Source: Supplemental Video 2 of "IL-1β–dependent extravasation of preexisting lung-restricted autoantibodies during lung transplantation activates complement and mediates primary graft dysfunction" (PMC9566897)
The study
The authors transplant left lungs between genetically identical mice, give recipients antibodies against the lung self-antigens collagen type V and K-alpha1 tubulin, and test whether and how these antibodies affect the graft.

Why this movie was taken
It is part of the imaging of where and how much injected antibody is deposited in the lung. It is two-photon intravital microscopy of the exposed left lung of an anaesthetised, ventilated mouse. Green: FITC-dextran (2 million Da), injected intravenously 5 min before imaging to show blood vessels. Magenta: anti-collagen V antibody coupled to phycoerythrin, injected intravenously at 1 mg/kg. Single panel; frames are averaged to reduce breathing movement. The printed clock runs from 0 to about 15 min 25 s; the methods state imaging for 5 min before and 15 min after antibody injection, so the injection time on this clock is unsure. Scale bar 50 µm. The caption does not say whether the lung is transplanted or a non-transplanted control; from the file order it is probably the transplanted one.

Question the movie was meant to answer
Does the labelled antibody appear in the lung after injection and, if so, when, where and how much?

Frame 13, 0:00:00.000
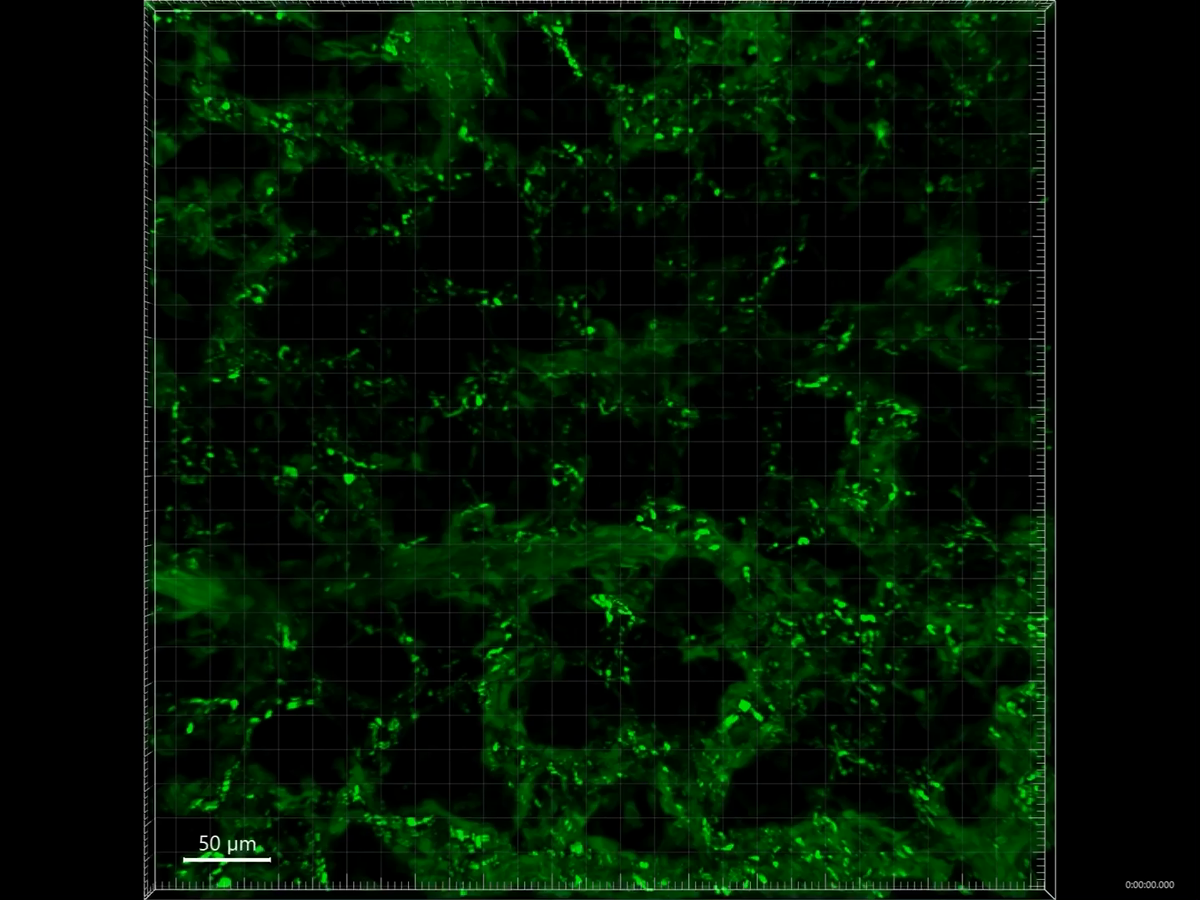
The lung's gas-exchange tissue is a foam of air-filled alveoli whose thin walls carry a dense capillary mesh between endothelium and epithelium; the opening title identifies this lung as the transplanted one. The FITC-dextran, at 2 million Da, is too large to cross intact endothelium readily, so it mainly marks plasma. Here it outlines dark, rounded spaces, many about 40-60 µm across and probably alveoli. It also fills smoother bands some 30-45 µm wide, likely small arterioles or venules feeding or draining the capillaries. The dextran has therefore reached much of this vascular bed, though a single averaged frame cannot show flow speed.

The bright specks along the walls are less certain. They could be plasma trapped between blood cells in narrow capillaries, dextran taken up by phagocytes or endothelium, or autofluorescence.

Collagen V is a matrix protein, normally built into collagen fibrils beneath the endothelium and in the interstitium. Circulating IgG should have little access to it unless the barrier is leaky or the matrix exposed, as is proposed after transplant injury (PMC11235341). The experiment asks whether the phycoerythrin-labelled antibody finds such sites.

No antibody signal is visible yet, and the air spaces hold no obvious dextran. This serves as a baseline, probably before injection, and shows no gross plasma flooding of the alveoli.

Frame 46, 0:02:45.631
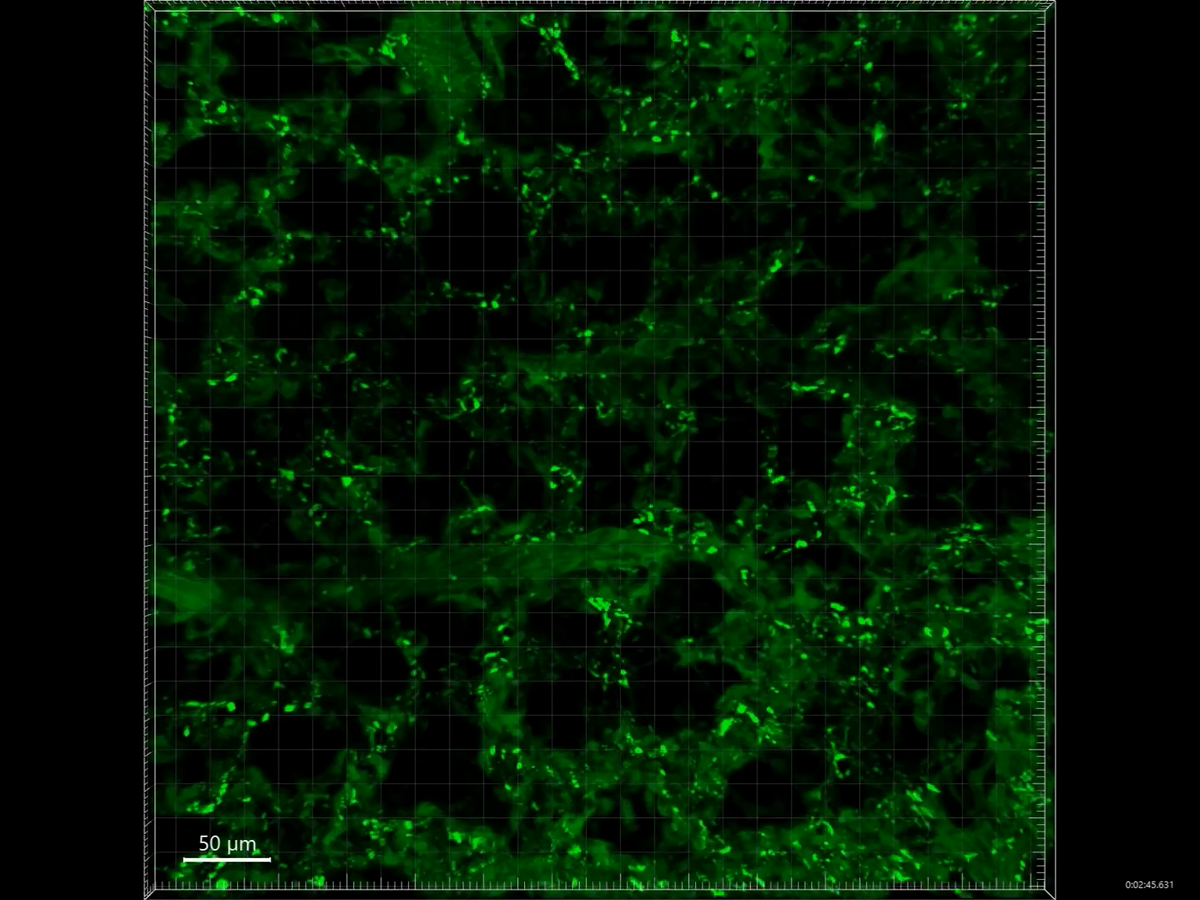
The lung holds steady for nearly three minutes. The dextran stays in the larger vessels and capillary walls, and the alveoli remain dark, so there is still no gross plasma leak into the air spaces. Walls that look fuller at one moment and thinner at another come and go with the slightly shifting depth of a breathing lung, so they do not show vessels dilating or leaking.

The bright specks are now more informative. Several clusters, including a beaded row along one septum and ring-like groups roughly 10-15 µm across, recur in the same places. Plasma gaps between flowing blood cells should be replaced within seconds, so these are more likely fixed: dextran held by endothelium or resident phagocytes, stalled capillary segments, or autofluorescence. The rings are about the size of a cell, but their identity is a guess.

No anti-collagen V signal is detectable. Either the antibody has not been injected, or too little has accumulated to see.

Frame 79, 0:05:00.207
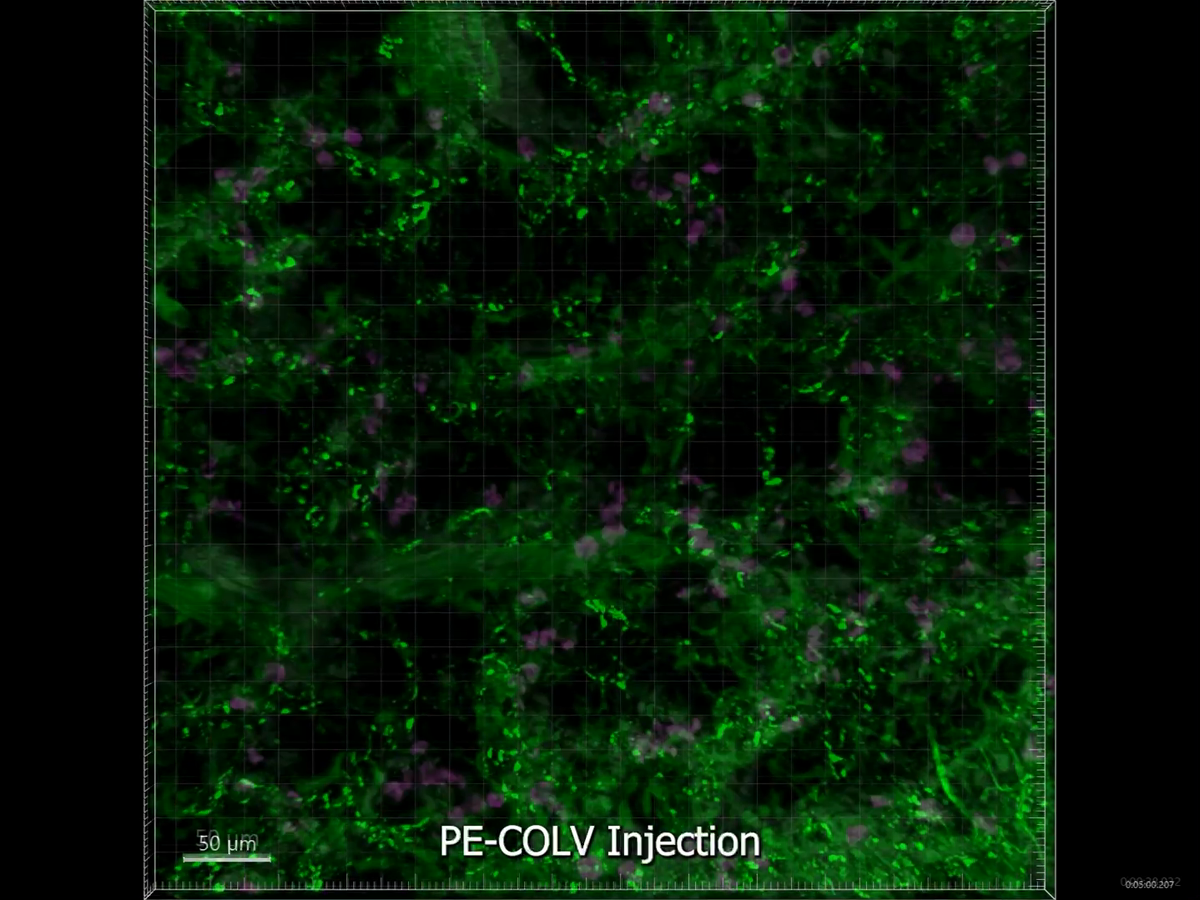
The injected anti-collagen V antibody now appears in the lung. Its signal sits mostly in discrete patches, many roughly 10-15 µm across, scattered and clustered along the alveolar walls, with some seeming to project into the air spaces. The caption marks injection at about 5 min, so the earlier absence of signal was pre-injection baseline. The clock stays at 5:00 while the patches brighten and a second clock and scale bar show through, so this is a fade between clips and says nothing about binding speed.

Collagen V bound in matrix should look more like fibrils or sheets along septa and vessels. These cell-sized bodies more likely are leukocytes or macrophages holding antibody, perhaps through Fc receptors, though local deposits on exposed matrix remain possible. Autofluorescent macrophages are less likely if display settings matched at baseline. The larger vessels carry only a faint haze, perhaps circulating antibody. Dextran still does not flood the alveoli.

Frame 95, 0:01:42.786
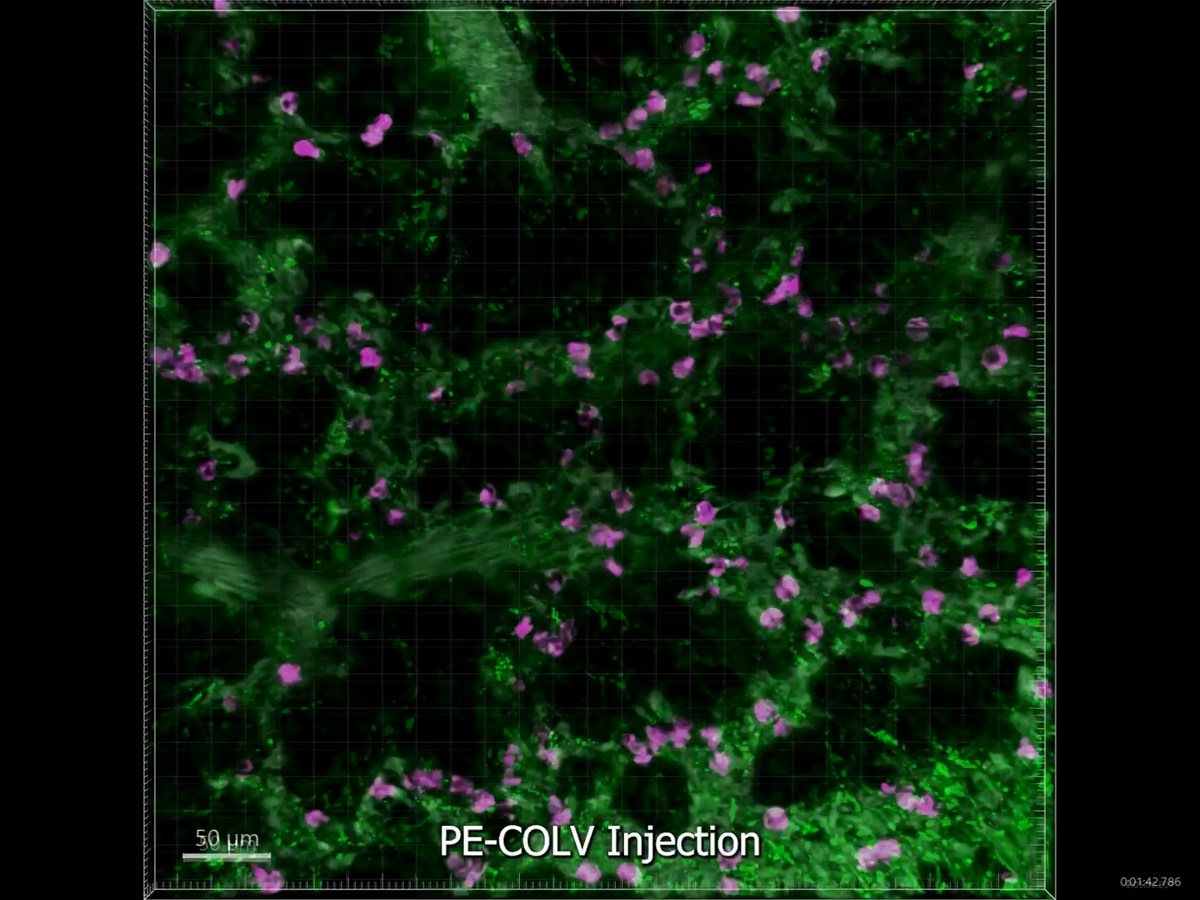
The antibody is in the blood and also concentrated on or in individual cells of the alveolar walls. The larger vessels and septal capillaries have a pale haze where anti-collagen V overlaps dextran, while many bodies about 10-15 µm across are far brighter. Several look like rings or crescents with darker centres, as expected if label coats the surface or fills cytoplasm around a nucleus.

The clock has restarted for the post-injection clip. Within it, a ring of labelled cells along one septum breaks up and rearranges between about 1:05 and 1:42, and a round one appears briefly in a large vessel, though other groups stay nearby. Breathing shifts could explain some of this, but it favours mobile leukocytes, perhaps neutrophils or monocytes binding IgG through Fc receptors, over fixed matrix deposits. Their identity and the receptor are guesses.

No labelled fibrils are evident, and the alveoli stay largely dark. The apparent brightening comes from the blending of the two clips. Once that is allowed for, the cells and the vascular haze are already at full brightness in the first measurable post-injection image and stay level, so most of the uptake came before it.

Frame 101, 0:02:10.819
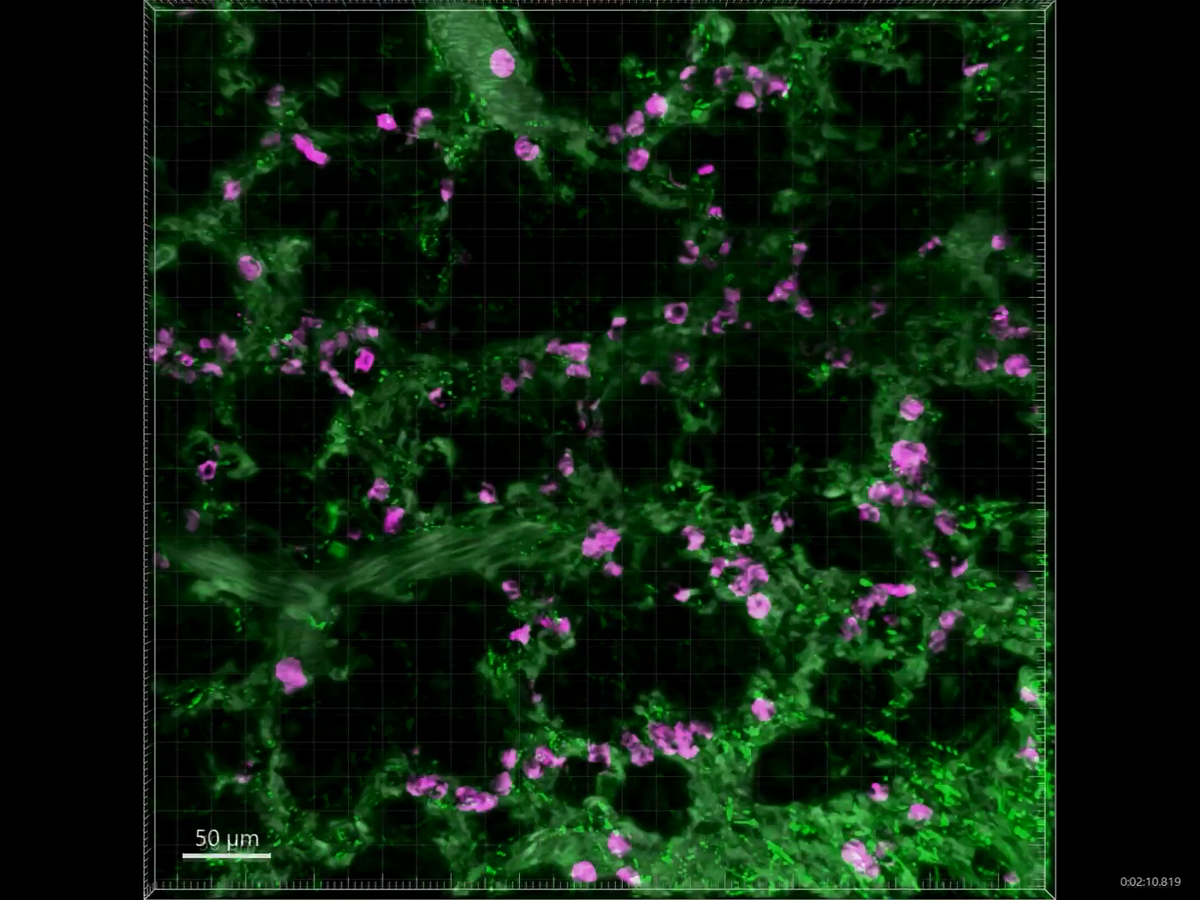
Antibody-labelled cells are caught mid-rearrangement in the lung's vessels, which strengthens the case for mobile leukocytes over fixed collagen deposits. The tissue picture barely changes until the last step, so the rearrangement cannot be timed closely within these 28 s. By its end, a round labelled cell about 15 µm across lies inside the large vessel, where none was before. Its crisp outline in an averaged frame hints that it is adherent or moving slowly.

Other labelled cells are stretched into rods 20 µm or so long in the septa. Leukocytes are known to deform this way in lung capillaries narrower than themselves, so these may be squeezing through. Clumps in the septa may be leukocytes crowding together, though overlap in depth could mimic this.

Several cells keep their places while neighbours have moved or been replaced, suggesting a mix of held and travelling cells. Antibody haze persists in the vessels, no labelled fibrils appear, and the alveoli remain largely free of dextran.

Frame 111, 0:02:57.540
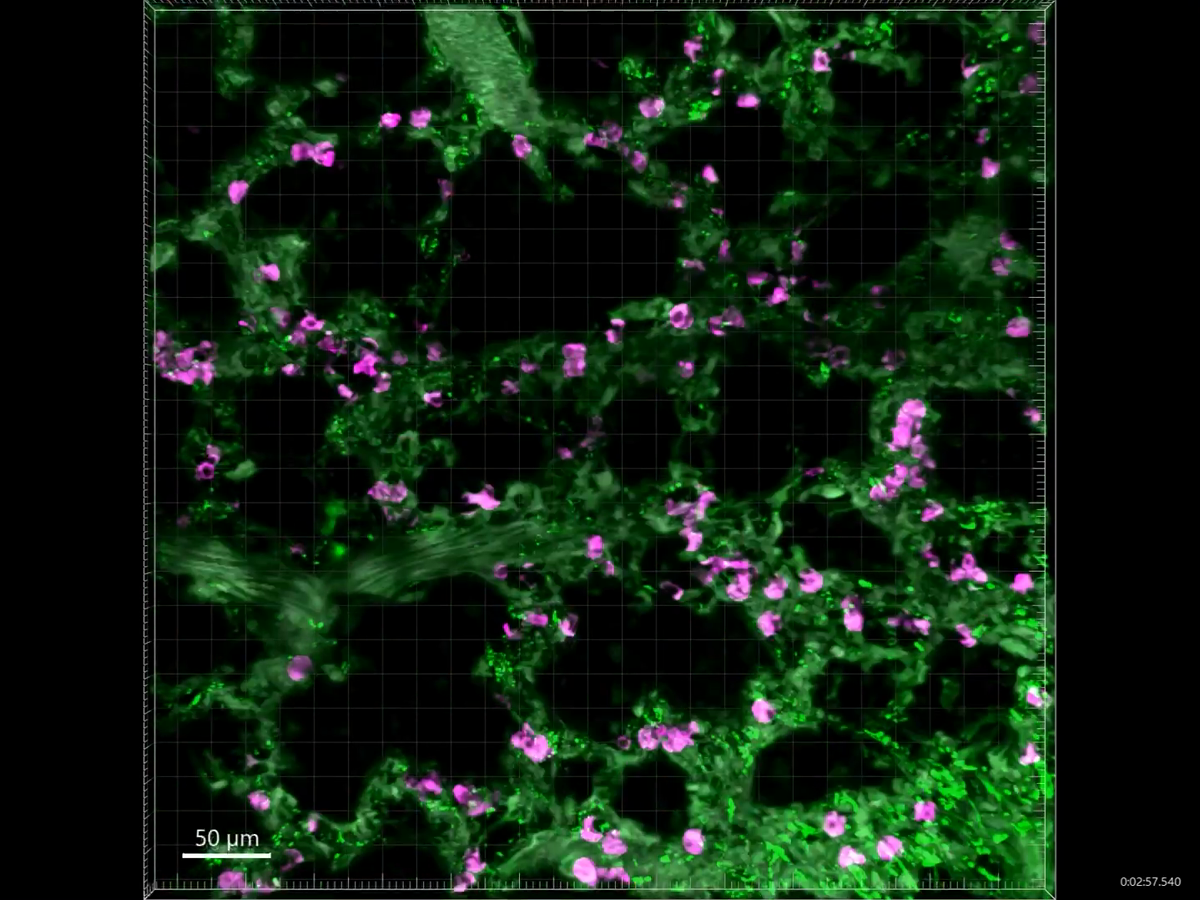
Antibody-labelled cells keep redistributing through the lung's small vessels, returning to some sites and leaving others. By 2:38 the round cell has left the large vessel, so any hold there was temporary. Its apparent stillness until 2:29 is weak evidence for adhesion, because the whole picture is unchanged and probably repeats one averaged image.

Some of the 2:38 change reflects a shift in depth. By 2:57, however, the dextran outlines of most vessels and alveoli again resemble those at 2:10, while many labelled cells differ, which strengthens the case for real cell movement. In one small vessel, a compact clump has become a column about 50 µm long, as if leukocytes were queuing or passing in file. Cells elsewhere remain grouped along the same septa, though individuals cannot be tracked between images.

This fits the stop-and-go transit known for neutrophils in lung capillaries, but their identity remains a guess. No labelled fibrils or dextran flooding of alveoli are evident.

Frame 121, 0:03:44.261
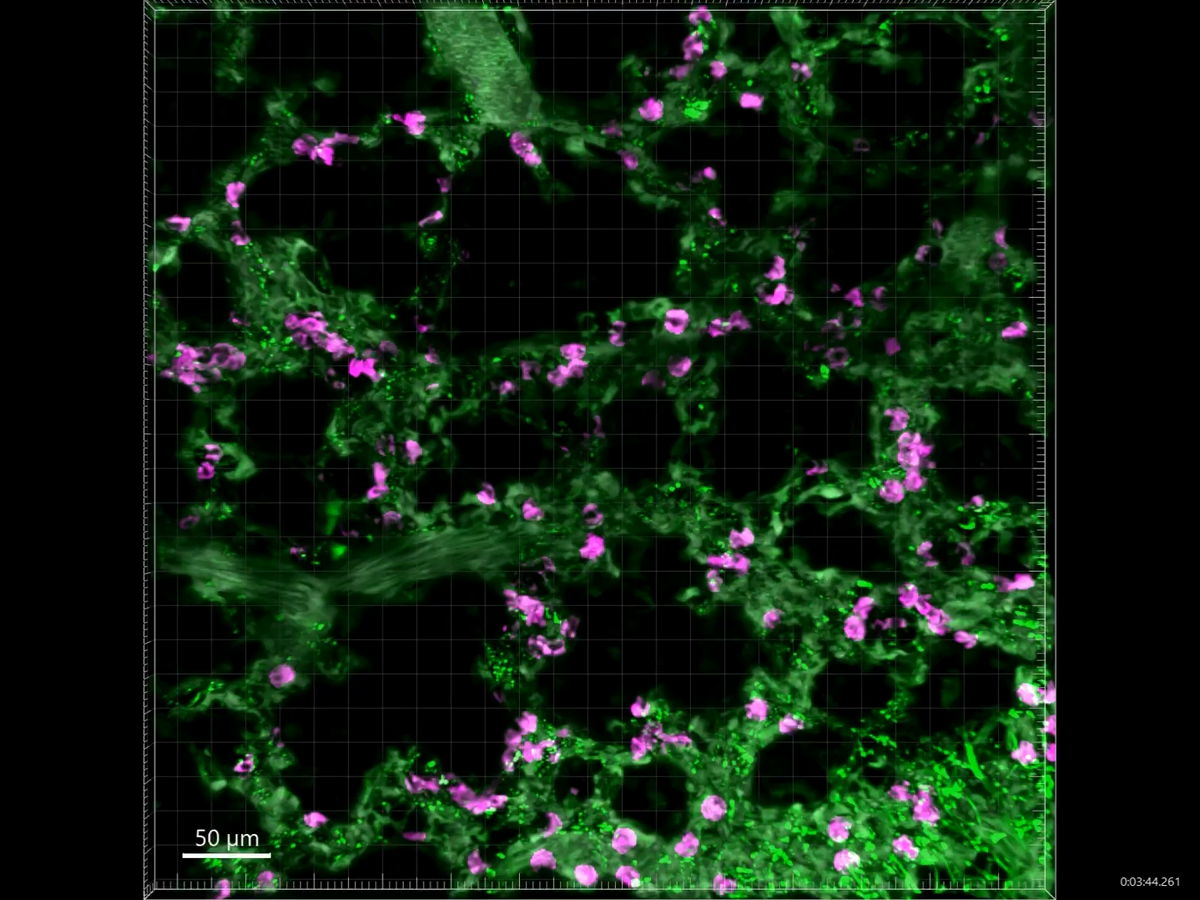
Antibody-labelled cells keep trafficking through the alveolar capillaries, while a subset stays held. By 3:25 the packed column has loosened into several separate round cells along the same small vessel. Nearby, a row of round cells in one septum has largely cleared, and a chain about 40 µm long has formed along an adjoining septum. This would fit leukocytes pausing in narrow segments and then moving on, though cells cannot be matched one to one.

The dextran specks offer a useful internal check: several clusters keep their positions while labelled cells beside them change. A depth shift could explain part of the difference, but that contrast favours real movement. A few labelled cells, including a ring-shaped one in a septum, also stay put, so retention varies.

The image is otherwise unchanged before 3:16 and after 3:25, so speeds cannot be read. Labelling remains cellular, with no evident fibrils and no dextran flooding the alveoli.

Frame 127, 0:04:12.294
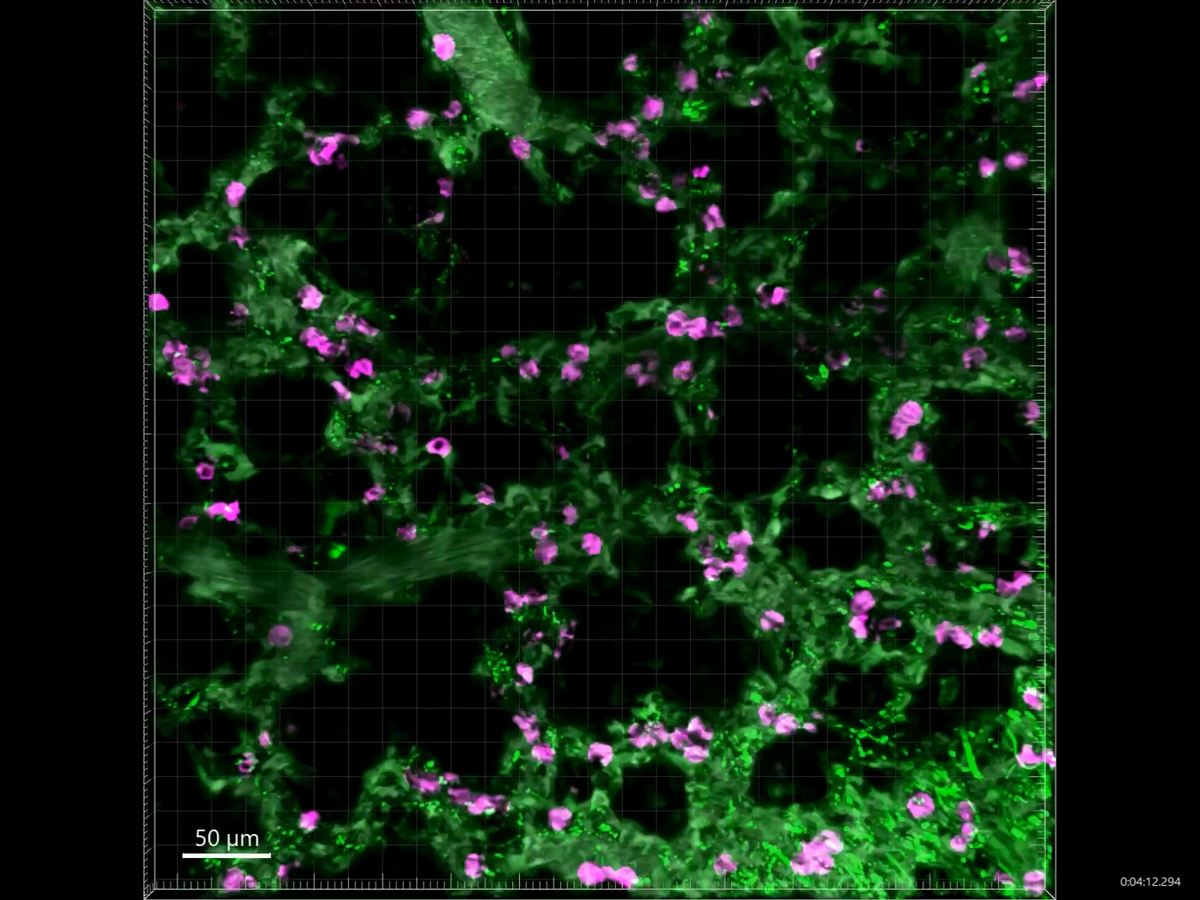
Some antibody-labelled cells now appear to stop in the lung's vessels, while others keep moving. By 3:53 a round cell has entered the large vessel and sits against its side wall. It holds that spot at 4:12, although the surrounding picture has been refreshed. That makes it better evidence for adhesion than the earlier large-vessel cell, whose stillness came from one repeated image. A ring-shaped cell that newly appears in a septum also stays put across this refresh.

The 3:53 image is partly at another depth. At 4:12, though, the dextran outlines again resemble those at 3:44, and some labelled pairs and clusters have returned with them, so their absence was probably optical. Elsewhere the packed column of cells has thinned to a compact pair with a few cells below it, which favours real movement. In the other large vessel, a round cell lies about 20 µm nearer the branch, perhaps by crawling or replacement.

No labelled fibrils are evident, and the alveoli remain largely free of dextran.

